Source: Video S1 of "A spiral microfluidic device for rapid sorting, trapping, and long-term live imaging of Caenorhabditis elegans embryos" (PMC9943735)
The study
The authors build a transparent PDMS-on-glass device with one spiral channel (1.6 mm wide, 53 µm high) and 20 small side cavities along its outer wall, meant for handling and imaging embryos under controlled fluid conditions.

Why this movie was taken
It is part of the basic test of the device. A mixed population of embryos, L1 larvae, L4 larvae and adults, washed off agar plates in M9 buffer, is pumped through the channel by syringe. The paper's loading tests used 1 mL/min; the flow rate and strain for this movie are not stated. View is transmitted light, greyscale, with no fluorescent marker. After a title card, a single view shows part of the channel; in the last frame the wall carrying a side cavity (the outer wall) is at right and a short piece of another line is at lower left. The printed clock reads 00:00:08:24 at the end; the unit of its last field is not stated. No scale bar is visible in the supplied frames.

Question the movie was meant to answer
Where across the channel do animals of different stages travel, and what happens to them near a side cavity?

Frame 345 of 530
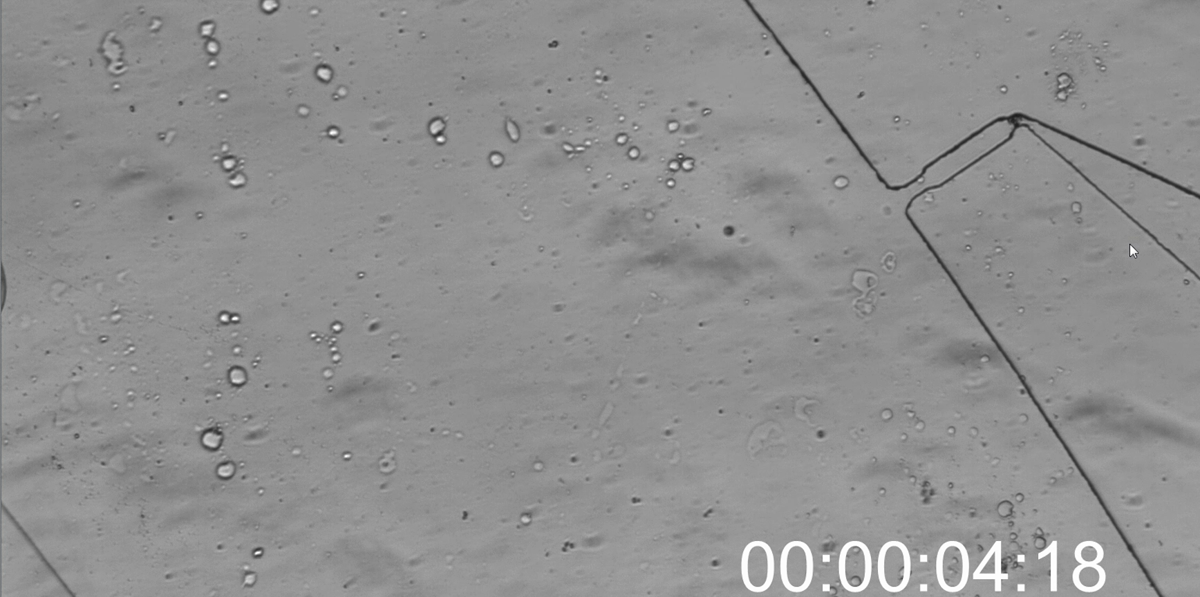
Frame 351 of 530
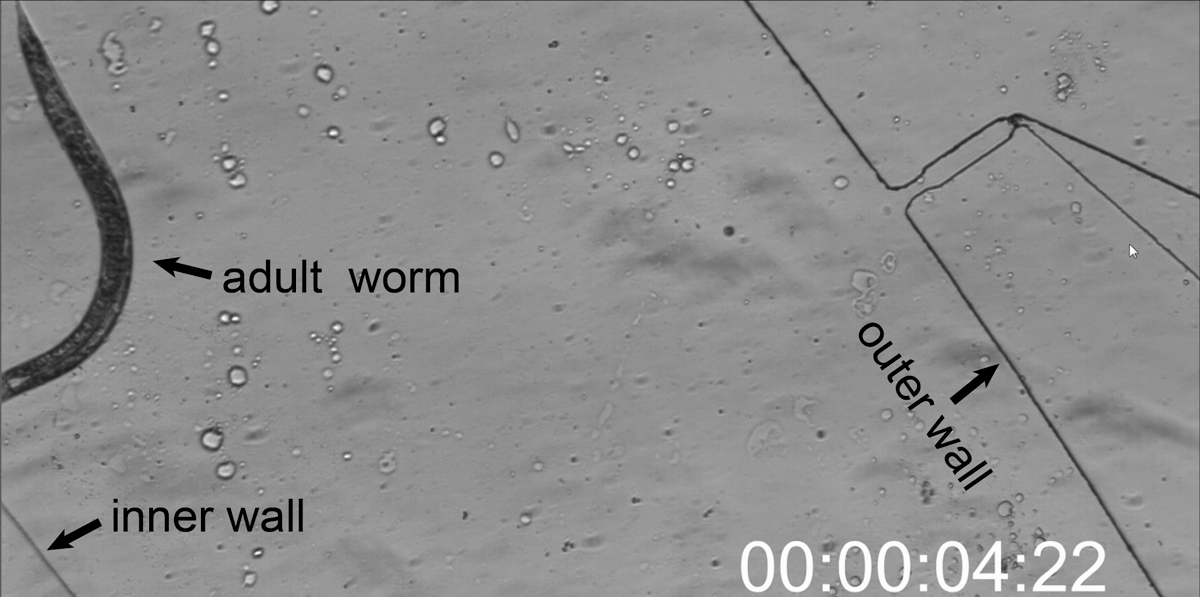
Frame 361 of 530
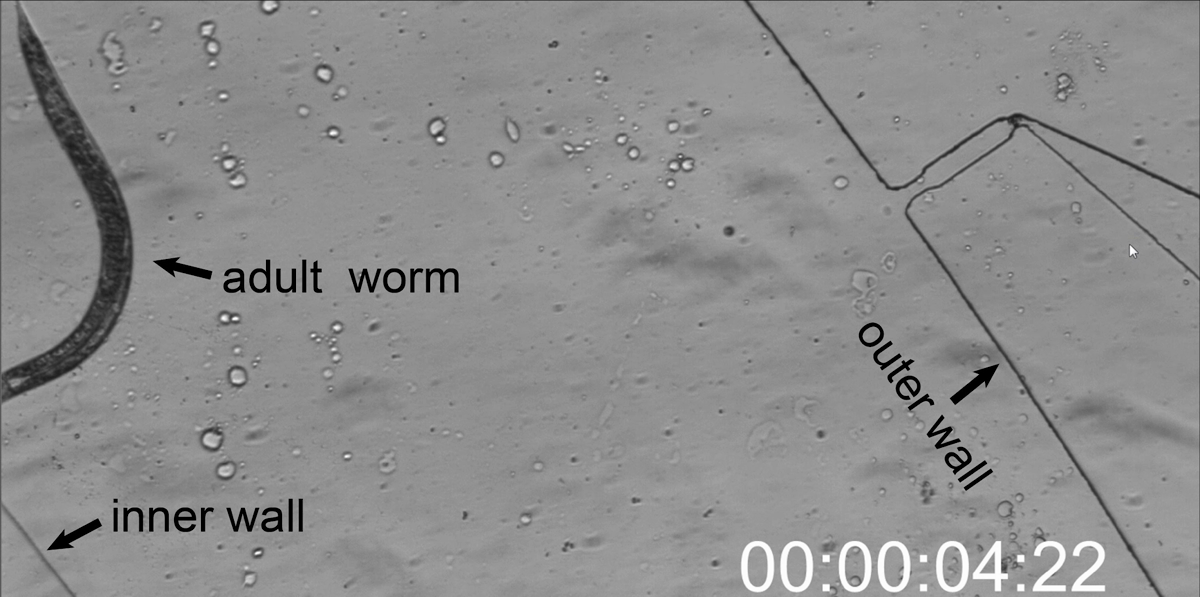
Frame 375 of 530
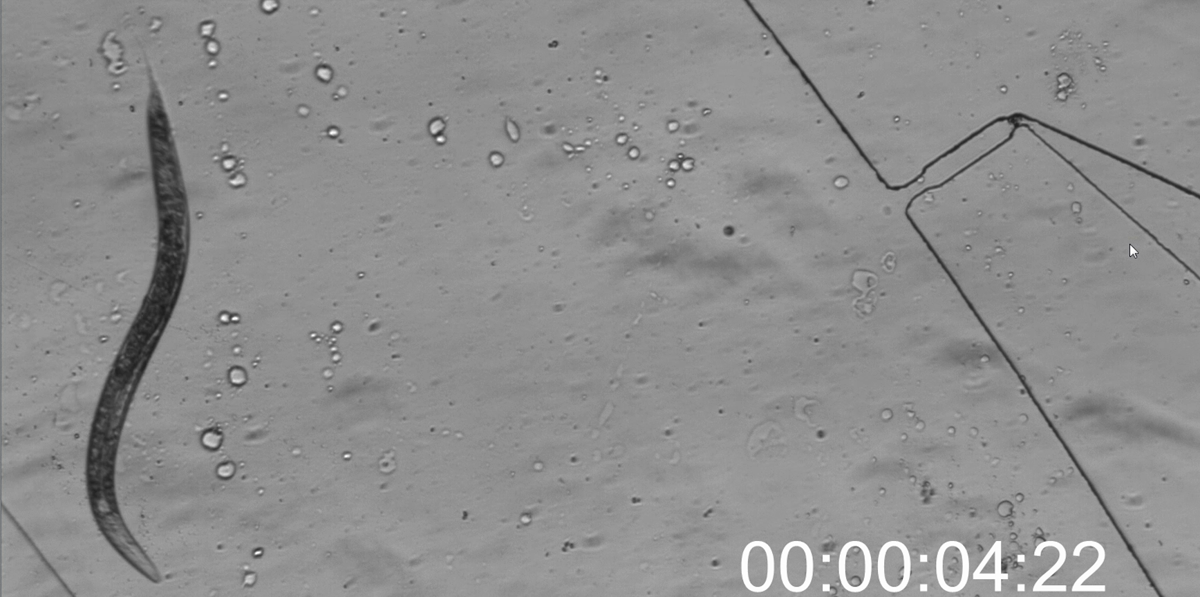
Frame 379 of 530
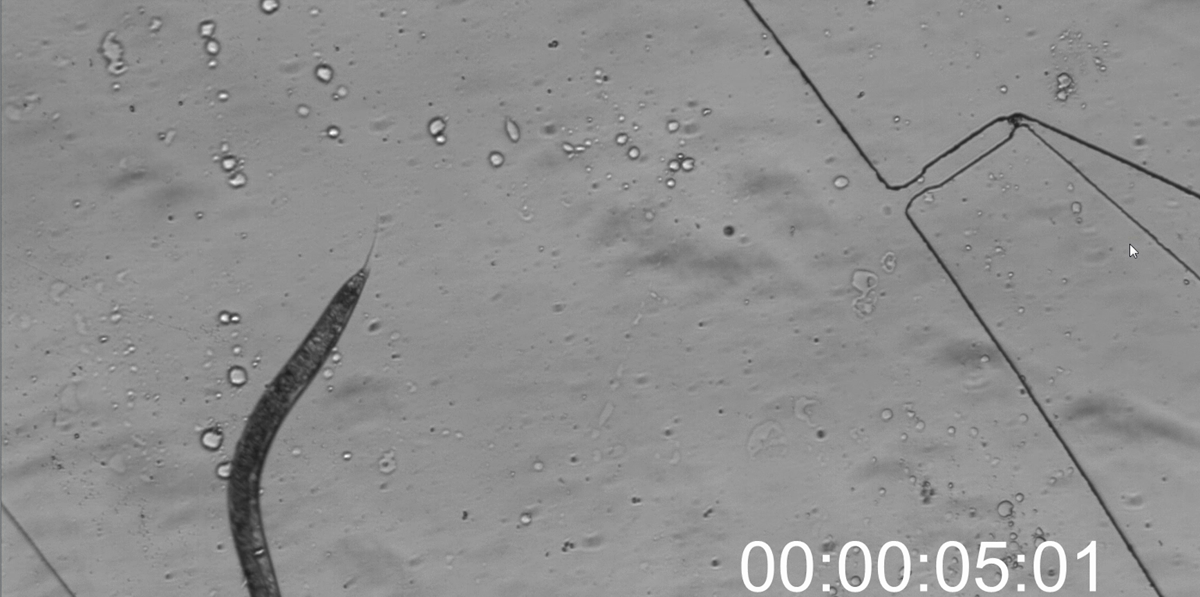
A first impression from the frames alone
A passive speck and the embryo share an outward drift, and the embryo's drift steepens toward the cavity. Seen: a mid-channel speck moves from about 37% to 45% of the way across over 1 mm, and the embryo drifts at a similar slope before its shift per count roughly doubles near the mouth. Inference: two processes may be superposed, a cross-channel component shared by everything (outward leakage, or the channel curving or widening) and a short-range pull from fluid draining through the cavity. Only the second would be capture. The visible walls beyond the neck spread apart, consistent with a drain. A shared drift would mean the early outward motion is not embryo-specific.

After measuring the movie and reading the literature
One drain flow can explain both drifts
In one clip, specks and an embryo bend toward an empty side pocket in a way that one drain flow can explain, and specks that pass after the embryo plugs the pocket bend much less.

What is not tested comes first. Nobody mapped the flow with the pocket sealed, the clip holds a single plugging event, and larger worms were not tracked. The cause given here is therefore inferred from a few objects.

The first reader saw a mid-channel speck and the embryo drift outward and proposed two causes: a drift shared by everything, plus a short pull at the pocket. The drift is real. In curved coordinates set by the walls, which fit as concentric arcs to 0.37 px, all six tracks with the pocket open lean outward in the downstream sense. The speck in frames 328-343 moves from 38.3 to 42.7% of the width, less than the reader's 37 to 45%. It steepens on its own approach, and so does the embryo, from 0.09 to 0.36. Part of the embryo's 'doubling per count' is uneven frame timing.

A uniform stream with one drain at the mouth fits the three forward tracks, two specks and the embryo, with 30-37% of the flow drained. The speck value predicts the embryo's path to 0.2% of the width, but this is a weak test: shifting the mouth by 30 px moves the embryo's own estimate between 0.20 and 0.48. The speck estimates barely change. Small extra drifts improve the speck fits, with differing signs, so a minor second component is not ruled out.

The movie holds a natural comparison. After the embryo plugs the pocket, four specks give 6-11% drained and a translucent body about zero. One speck close to the mouth drifts at 0.135, where open flow would give 0.54. In movie S2, with an occupied pocket, 3 of 3 objects give 3-5%. Flow speed also changed in the main movie, so plugging is the likely reason, not the proven one.

Between frames 280 and 312, three specks run upstream and all move inward. That direction suits drain flow and not inertial migration, but only one gives 29%; the others give 9-12% and about 18%. Either the split varied during reversal or these faint tracks are poor. Reversed editing is not excluded.

The paper states the principle: pocket flow traps embryos and occupied pockets are bypassed. Its calculated ratios agree with about 2.3 here. Figs 1-3 show no trajectories; the supplement's figures could not be displayed. The nearest opened study, PMC6187321, already simulates vacant and occupied traps, including the leak. What is left as new is a rough measurement for this device.

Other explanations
1. Two superposed processes, shared drift plus short-range pull (first reader). For: embryo final slope far exceeds the specks'; extra drift of 0.009-0.02 improves three speck fits; embryo fit is sensitive to mouth position. Against: extra drift changes sign between specks, is about zero for the embryo, and speck drift falls on plugging. A small second component about 0.2-0.3; a dominant one about 0.05.
2. Channel curving or widening. Against: concentric fit 0.37 px, curved coordinates used, geometry does not change on plugging. <0.02.
3. Dean or inertial migration in view. For: the paper's stated sorting mechanism. Against: should not reverse with flow (3 of 3 reversed tracks move inward) or fall on plugging; clip moves about 75 um per frame (about 2 mm/s if the clock is 25 frames/s) against about 200 mm/s mean at 1 mL/min (inference; fails if the clip is slowed). <0.05. How animals were sorted upstream is untested.
4. Flow merely changed with time, not because of plugging. Not excluded: one transition, and steps are larger afterwards (about 45-75 px against 30-55 px). Split by speed is not expected at low Reynolds number. About 0.1.
5. Time-reversed editing in 280-312: step patterns are not a palindrome; not excluded. Forward tracks do not depend on it.
6. Tracking error: residuals 0.3-2.3 um against about 70-130 um moves; rejected for the main tracks, open for the faint reversed ones.

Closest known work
PMC6187321 (opened, passages) is the nearest: designed and simulated Qtrap/Qbypass at vacant and occupied traps, and states that streamlines remaining into an occupied trap allow multiple capture. Same principle, including the leak; differs in cells, geometry, and simulation rather than tracked particles.
PMC9943735 (source; opened, passages): same device and drain by design; no measured trajectories in the parts read.
PMC4423638 (opened, passages): C. elegans embryo array by hydrodynamic trapping with simulated streamlines; no open/plugged comparison in the passages read.
PMC4661846 and PMC11727769, abstract openings only: flow-resistance trapping; side-channel filtration.
Left as new: only the numbers for this device, from a few tracks.

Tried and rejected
Simple median-background detection was swamped by compression flicker and replaced by gradient-normalised detection. A straight-wall frame was dropped. A hand-linked track of the translucent body was replaced by correlation tracking. A speck possibly leaving the empty cavity in reversed flow could not be followed. Added on review: two-point tracks, mouth and wall sensitivity, and an exact test; these weakened the embryo prediction and the claim that reversed flow retraces one fixed split. Supplement figures could not be opened. Searches gave no closer match.

